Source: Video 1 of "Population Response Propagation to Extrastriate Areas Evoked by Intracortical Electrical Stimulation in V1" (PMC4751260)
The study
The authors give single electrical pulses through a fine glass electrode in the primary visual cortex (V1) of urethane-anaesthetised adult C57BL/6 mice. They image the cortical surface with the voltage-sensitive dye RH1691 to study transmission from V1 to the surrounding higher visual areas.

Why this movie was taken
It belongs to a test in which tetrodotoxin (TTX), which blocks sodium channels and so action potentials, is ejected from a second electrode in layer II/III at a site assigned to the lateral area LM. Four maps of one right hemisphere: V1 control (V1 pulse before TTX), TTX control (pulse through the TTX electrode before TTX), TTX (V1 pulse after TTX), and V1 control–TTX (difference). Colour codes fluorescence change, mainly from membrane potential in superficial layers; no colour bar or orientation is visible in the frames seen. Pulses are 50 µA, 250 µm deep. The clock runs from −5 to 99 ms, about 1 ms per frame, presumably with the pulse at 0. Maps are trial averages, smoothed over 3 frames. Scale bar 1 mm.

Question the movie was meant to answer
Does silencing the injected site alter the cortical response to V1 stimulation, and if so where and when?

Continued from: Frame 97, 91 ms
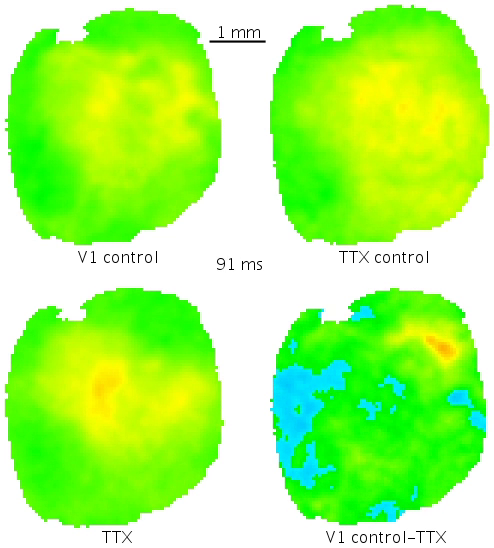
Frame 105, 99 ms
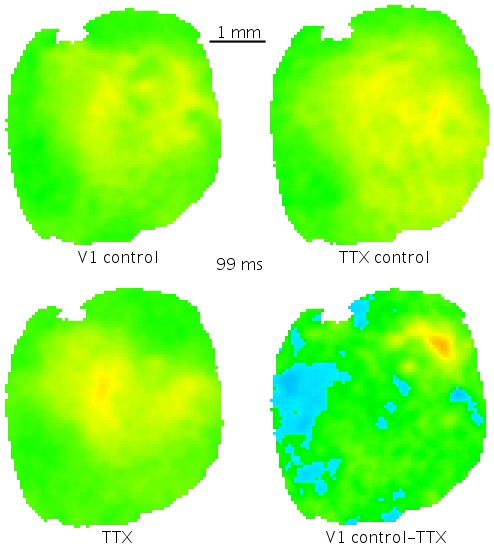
The cortex stays in its slow tail, with little further change: after TTX, the last peak along the arc shrinks almost to a point by about 95 ms, at or slightly below the control level there. Before TTX, V1's weak plateau hardly moves, and the response to direct LM stimulation dims only slightly.

LM remains nearly flat after TTX, and its small deficit stops shrinking. The control tail therefore includes LM but fails there under TTX, so uniform baseline drift cannot explain all of it, as I allowed at 91 ms. Residual synaptic depolarisation or activity-dependent glial signals fit better. The negative border patch varies in area but not in depth, so its outline only reflects noise around one colour step; its cause remains open.

Overall, TTX spares V1's initial excitation, removes nearly all of LM's response from about 8–10 ms onward, and delays and weakens the surrounding recruitment and later V1 activity. Without washout or selective silencing of LM cells, lost relay and blocked passing axons remain inseparable.

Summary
V1 and the surrounding higher visual areas excite one another through glutamatergic axons and local recurrence; inhibition and synaptic depression probably end the response. RH1691 reports the pooled, largely subthreshold voltage of superficial layers. The cortex is flat until about 2 ms, when V1 or the LM site, whichever is stimulated, begins to depolarise. Direct LM stimulation drives a partner patch and a site near V1 by 8–10 ms. Before TTX, V1 stimulation excites LM at 8–10 ms and a further patch by 12 ms. An arc forms by 23 ms and a nearly closed ring by 30 ms; excitation fills the interior by about 37 ms, then dims while its edge creeps outward until about 53 ms. After TTX, V1's first response is unchanged, but LM stays nearly flat. The partner patch keeps a faint response from 10–12 ms, and much of the surrounding cortex activates strongly only at 34–43 ms, then spreads until about 60 ms. By 91–99 ms only a weak, slow tail remains. The TTX map appears to use a scale about 20% more sensitive than V1 control, so strengths are compared here through the difference map.

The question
Yes: TTX at the LM site alters the response to V1 stimulation. The loss begins there at 8–10 ms (10 ms frame), reaches the partner patch by 12 ms and most of the arc by 17–23 ms. From about 18 ms V1 itself is weaker, by about 20–25% at 30 ms on its tip and LM-facing flank. At 43 ms the main loss has two parts: a core of roughly 1 mm around LM, which weakens later only because the control fades, and an outer rim, which nearly disappears by 65 ms as the TTX wave advances and the control fades. The strongly active area after TTX peaks at only about 60% of control. V1's initial excitation is spared. The movie answers where and when clearly for this hemisphere, but why only partly. Lost LM relay, blocked axons of passage and TTX diffusion remain inseparable, and without washout or a vehicle injection, drift in cortical state cannot be excluded.

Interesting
1. The far end of the arc, beyond the block, peaks about 10 ms late after TTX, yet at 43 ms it is stronger than V1, while the partner site nearer LM reaches only half its control peak. V1 input bypassing LM may ignite local recurrence, with LM normally speeding it; most V1 axons do branch to several areas, often LM with AL (PMC8641241). The delay is clear; the mechanism is only moderately likely. Optogenetically silencing LM cell bodies, sparing passing axons, would test it.

2. From about 37 ms, the control edge advances at roughly 0.02–0.05 mm/ms, well below thin-axon conduction but close to the 0.05–0.07 mm/ms reported for the bulk signal within mouse V1 after the same kind of pulse (PMC4521781). Chains of short-range synapses probably carry it across areas; a urethane-type active state might help. I am moderately sure of the speed, less of the cause. Sorting single trials by pre-pulse field potential, or repeating them in awake mice, would test it.

3. V1 is equally excitable after TTX at 4–5 ms and at most about 7% stronger at 8–9 ms, but weaker from about 18 ms. Missing LM feedback could explain the later loss: direct LM stimulation drives a V1 site about 0.5 mm from the V1 tip, and in other work LM feedback is relatively facilitating to V1 cells at offset retinotopic positions (PMC10244179). Blocked lateral spread and state drift are alternatives, so confidence is low to moderate. Silencing LM optogenetically only after V1's first response would test it.

